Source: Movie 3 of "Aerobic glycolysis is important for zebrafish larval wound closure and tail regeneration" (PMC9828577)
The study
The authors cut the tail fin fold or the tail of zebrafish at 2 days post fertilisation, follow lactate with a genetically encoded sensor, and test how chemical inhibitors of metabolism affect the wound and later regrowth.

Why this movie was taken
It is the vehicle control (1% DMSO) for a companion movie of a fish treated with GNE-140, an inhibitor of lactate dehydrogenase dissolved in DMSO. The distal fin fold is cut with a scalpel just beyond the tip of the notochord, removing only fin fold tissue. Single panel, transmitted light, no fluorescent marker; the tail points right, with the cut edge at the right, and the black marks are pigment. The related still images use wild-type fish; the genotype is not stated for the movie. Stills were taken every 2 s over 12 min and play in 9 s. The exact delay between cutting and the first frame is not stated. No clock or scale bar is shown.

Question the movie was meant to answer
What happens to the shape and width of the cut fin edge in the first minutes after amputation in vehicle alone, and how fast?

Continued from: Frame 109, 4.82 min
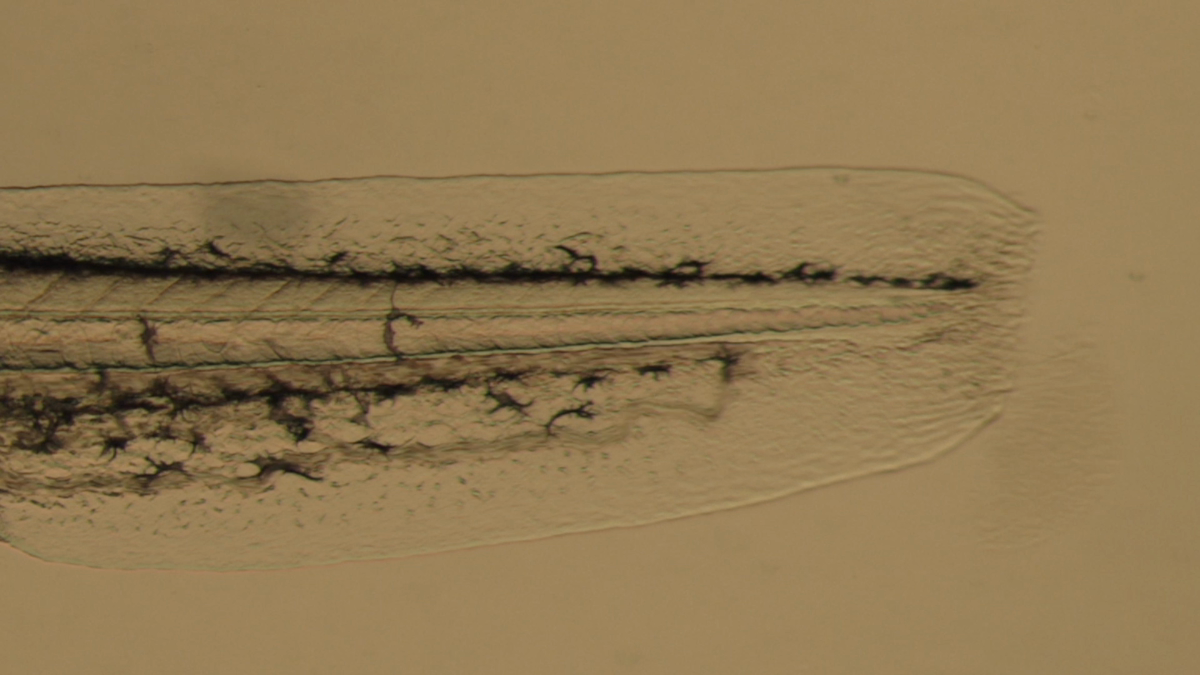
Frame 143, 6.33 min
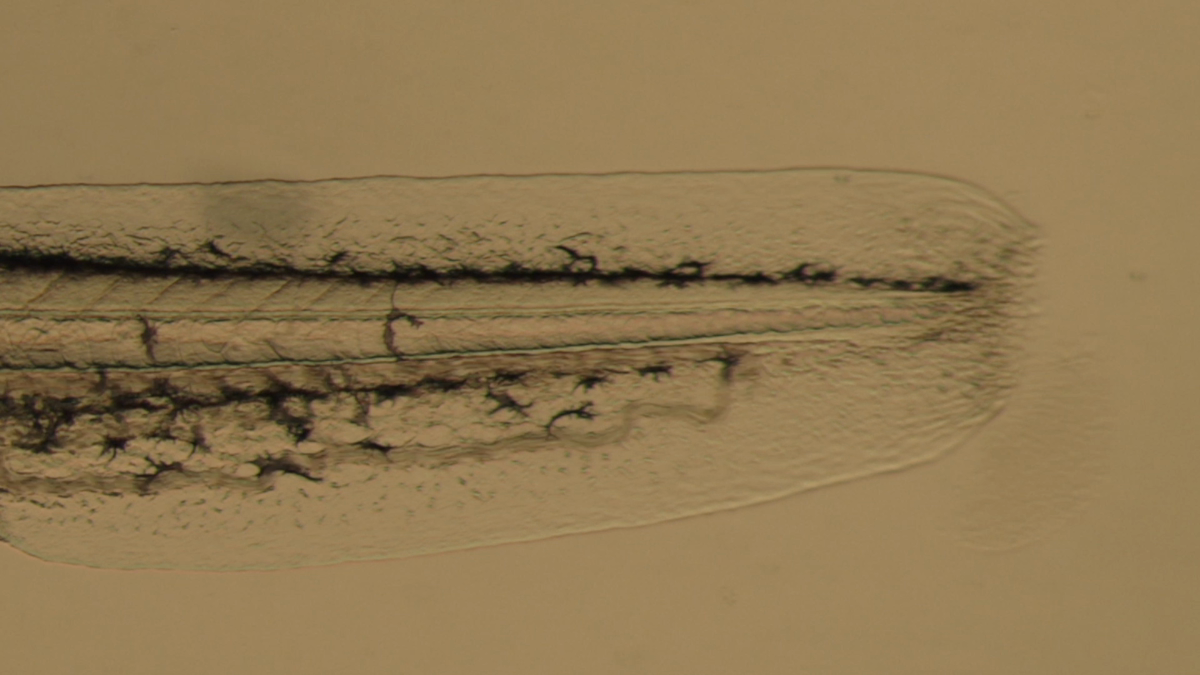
The wound epidermis is still drawing in its cut edge, at a pace only a little lower than before. The corners come about 10% closer than at 4.82 min, for a total narrowing of roughly 35%, at nearly 5% of the original width per minute. The dorsal corner now does about two-thirds of the moving and the ventral corner the rest, while the last melanophores hardly shift, so this asymmetry is not due to the tail bending.

Tissue is also starting to gather at the margin. Dark, granular texture is denser in a narrow band along the edge, especially inside the dorsal corner, where pleats converge. This is the first hint of a thickened rim, probably compressed, folded epidermis, though crowded pleats alone could darken it. Packed tissue and actinotrichia would be expected to resist further shortening, but the small drop in rate does not yet separate this from waning actomyosin tension. The edge has not retreated toward the notochord, and blood keeps flowing through the caudal vessel loop.

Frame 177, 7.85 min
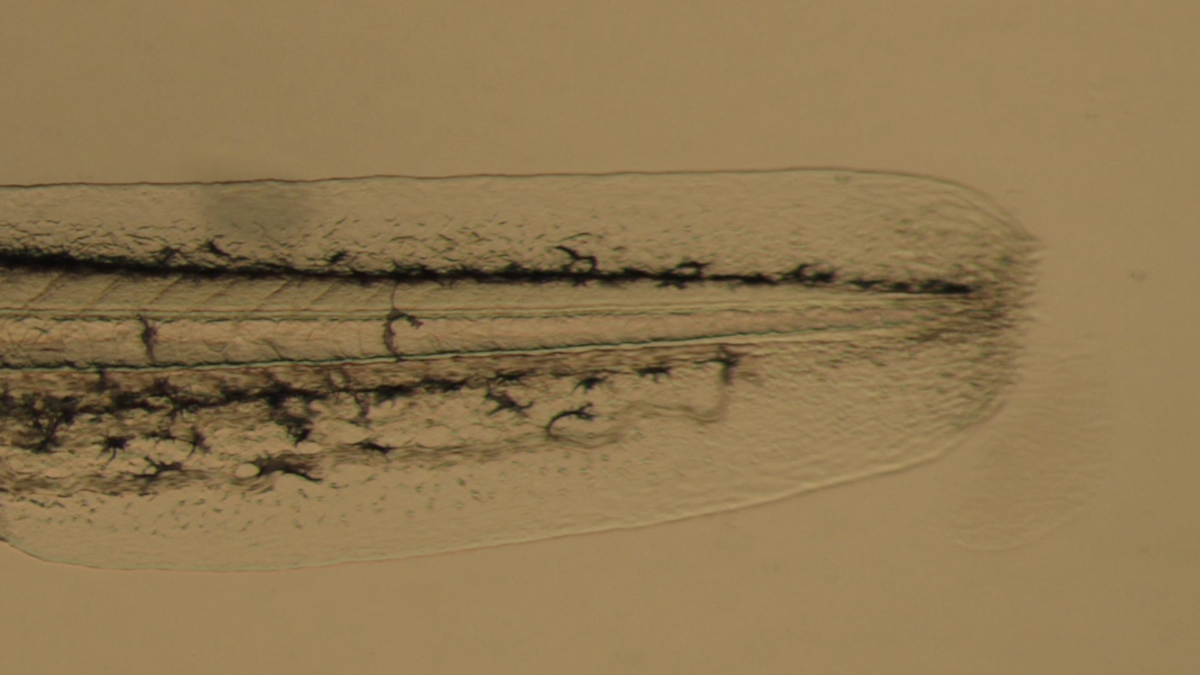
The wound epidermis keeps shortening its cut edge, but the pace is now clearly falling. The corners come roughly 8% closer than at 6.33 min, for a total narrowing of about 40%, at nearly 4% of the original width per minute. The dorsal corner does about three-quarters of the moving, while the ventral corner rises only slightly and the last melanophores hardly shift, so trunk bending explains little of this asymmetry. The dorsal side may simply be more compliant, or the ventral pleats more tightly packed.

The gathered tissue is becoming denser and more central. Dark pleats fan out from the margin just beyond the notochord tip and reach farther back into the ventral fin fold, which strengthens the case for a compacted rim. Folded epidermis probably accounts for most of it, though crowded actinotrichia could contribute. Slowing alongside denser packing fits rising resistance, but weakening actomyosin pull is not excluded. The edge still shows no clear retreat toward the notochord, and the earlier lengthening of the distal fin has not continued.

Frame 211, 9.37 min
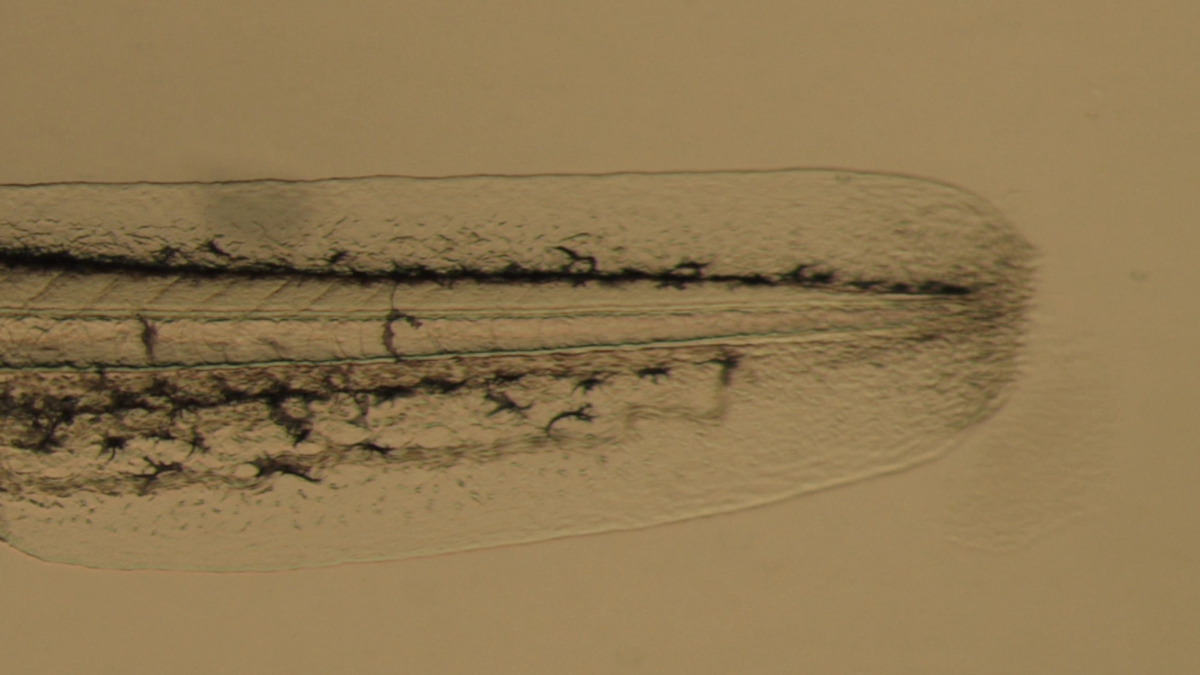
The wound epidermis is still drawing in its cut edge, but the response is nearing a plateau. The corners come only about 5% closer than at 7.85 min, for a total narrowing of roughly 43%, at about 2% of the original width per minute, against a peak near 8%. The dorsal corner again supplies almost all the movement, while the ventral corner, the last melanophores and the trunk stay in place, so this is local tissue shortening rather than tail movement.

The end of the fin is becoming blunter and more rounded. The ventral half of the edge bows slightly outward between the corners, and the dark pleated band now follows most of the margin. Shortening from dorsal to ventral, probably under continued actomyosin tension, may be pushing packed epidermis outward, though unfolding pleats could do the same. Either way, the edge has not retreated toward the notochord. Closure of the gap between the two epidermal sheets cannot be judged in this view.

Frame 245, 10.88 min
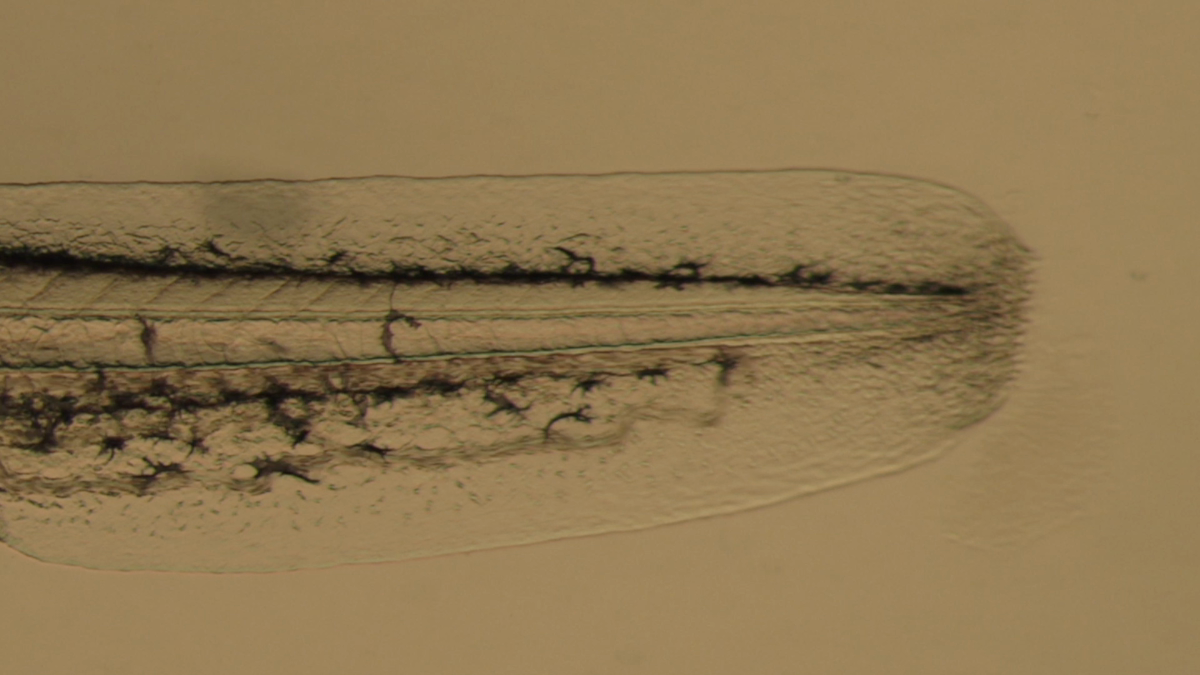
The wound epidermis has almost stopped shortening its edge. The corners come only 2–3% closer than at 9.37 min, near the measurement limit, for a total narrowing of roughly 45%. The rate is now about 1% of the original width per minute, against the earlier peak near 7%. What movement remains is again mostly the dorsal corner edging toward the midline, while the trunk and last melanophores stay in place.

The short dark pleats along the margin look slightly more compact, giving the edge a finely serrated outline, and they still converge beyond the notochord tip. The fin end stays narrow and rounded without springing back, so the margin probably still bears tension, now nearly balanced by packed epidermis and actinotrichia. Tissue that has set in its folded shape would look the same.

Red cells keep streaming through both limbs of the caudal vessel loop, so the fin edge reaches its plateau with the nearby circulation intact.

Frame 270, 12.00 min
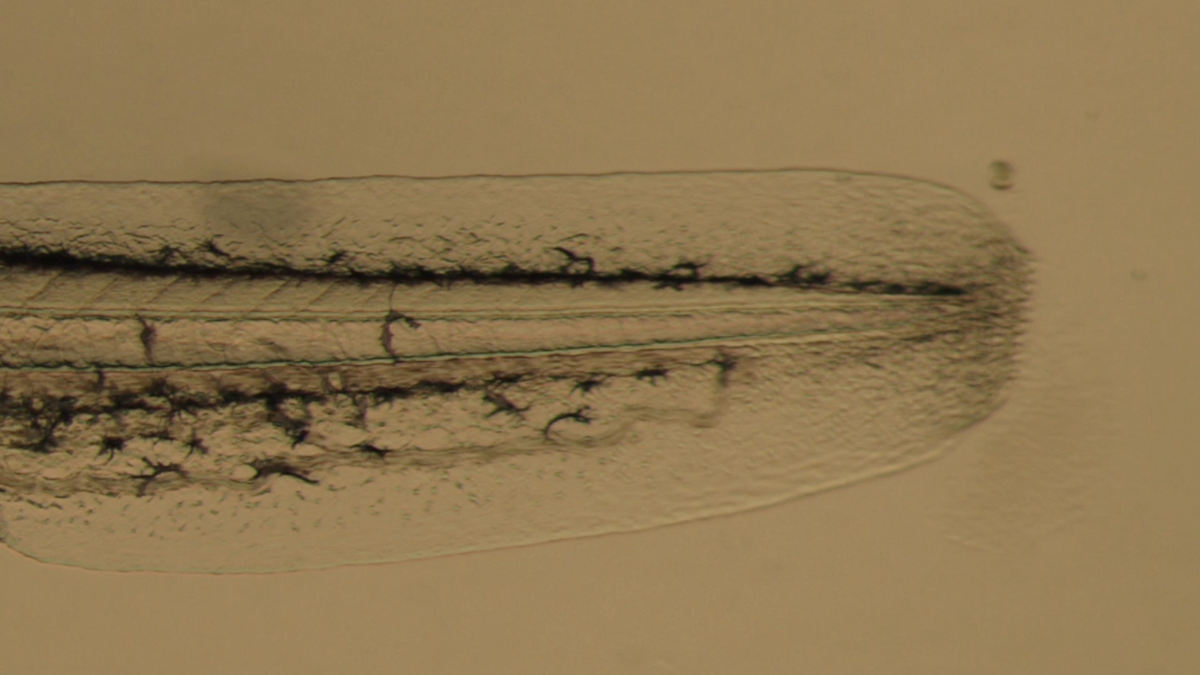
The wound epidermis has now essentially stopped shortening its edge. The corners change by no more than about 1%, within measurement error, so total narrowing stays near 45%. The rounded end and dark, serrated band of pleats persist without springing back, consistent with tension balanced by packed tissue or with folds that have set. In vehicle alone, this fish narrows its edge from the first seconds of the recording at about 4% of the original width per minute, speeds up to 6–7% between roughly 1.3 and 3.3 min, reaches half its final narrowing by about 3.9 min, then slows to a plateau. The edge never clearly retreats toward the notochord; whether the two epidermal sheets have sealed remains unseen. In other 2-day fin folds, sealing takes about an hour and the tissue relaxes afterwards (PMC3527495), so a plateau here need not mean a closed wound.

Blood still circulates: the red-brown texture in the caudal artery, vein and loop, and in the vessels between the muscle segments, keeps changing while the melanophores and muscle boundaries stay still, as moving red cells produce. A small round body travels around the fin tip from ventral to dorsal while the ribbed patch barely moves, so it is probably a swimming microorganism rather than a cell shed from the wound.

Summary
The larval fin fold is a flexible double epidermal sheet on a collagenous core, separating salty body fluid from fresh water. In other work on larval fins, hypotonic exposure after a cut triggers cell movement, and an actomyosin cable forms at the wound edge within minutes (PMC3527495). Here the cut edge is straight and sharp-cornered at 0.00 min, and its corners converge from the first seconds: they are about 2.5% closer at 0.54 min, 4% at 0.98 min and 9% at 1.78 min. The margin shortens at up to about 7% of its original width per minute, pleating the sheet behind it. From about 3.3 min it slows, gently at first and clearly after 6 min. By 7.85 min, when narrowing is about 40%, dark pleats converge beyond the notochord tip. By 12.00 min narrowing has levelled off near 45%, leaving a rounded, serrated end. Blood keeps flowing through the caudal vessels throughout. Contractile tension at or just behind the margin is the probable driver, resisted increasingly by packed tissue. Neither myosin nor sealing of the sheets is visible.

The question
In vehicle, the cut edge changes from straight and wide to narrow and rounded, losing about 45% of its dorsal-to-ventral width in 12 min. Narrowing proceeds at about 4% per minute in the first minute, is fastest (6–7% per minute) from roughly 1.3 to 3.3 min, reaches half its final value near 3.9 min and has nearly stopped by 11 min. The frames at 0.00, 1.78, 7.85 and 12.00 min show this best. The movie answers the question clearly for this fish, in relative widths. It is one animal without a scale bar, and because contraction is already under way at the start, the unknown delay after cutting hides the true lag. Measured the same way, the untreated companion fish starts more slowly but narrows by nearly 50%, and the GNE-140 fish narrows by under 1% in its first 2.5 min and by about 26% at 12 min. With one fish each, these comparisons cannot show whether DMSO alters the response or what lactate dehydrogenase contributes.

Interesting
First, the edge does not retreat as it narrows. Its middle lies farther beyond the last dorsal melanophores at 7.85 and 12.00 min than at 0.00 min, by nearly a tenth of the original cut width. Narrowing may extrude tissue distally, or epidermis may spread over the cut. The displacement is fairly certain, its cause is not. Tracking labelled epidermal cells and actinotrichia would separate these.

Second, the two sides take turns. Relative to the trunk, the ventral corner does about two-thirds or more of the narrowing until 1.78 min, both share it until about 3.3 min, and the dorsal corner does most of it afterwards. Cut angle, unequal stiffness or unequal tension could explain this. The asymmetry is clear here, though perhaps peculiar to this fish. Mirror-angled cuts, myosin reporters and laser severing of each half could test it.

Third, the haze is a bounded, ribbed patch that turns and drifts as one body from the dorsal corner to the ventral side, then stays there, which would be unusual for freely mixing fluid. It is roughly three-quarters as long as the cut is wide, so it may be the excised piece of fin fold or another thin tissue sheet, although mucus is possible, and I have only moderate confidence that it came from the wound. Epidermal labelling, lectin staining and filming from before the cut would show its origin.

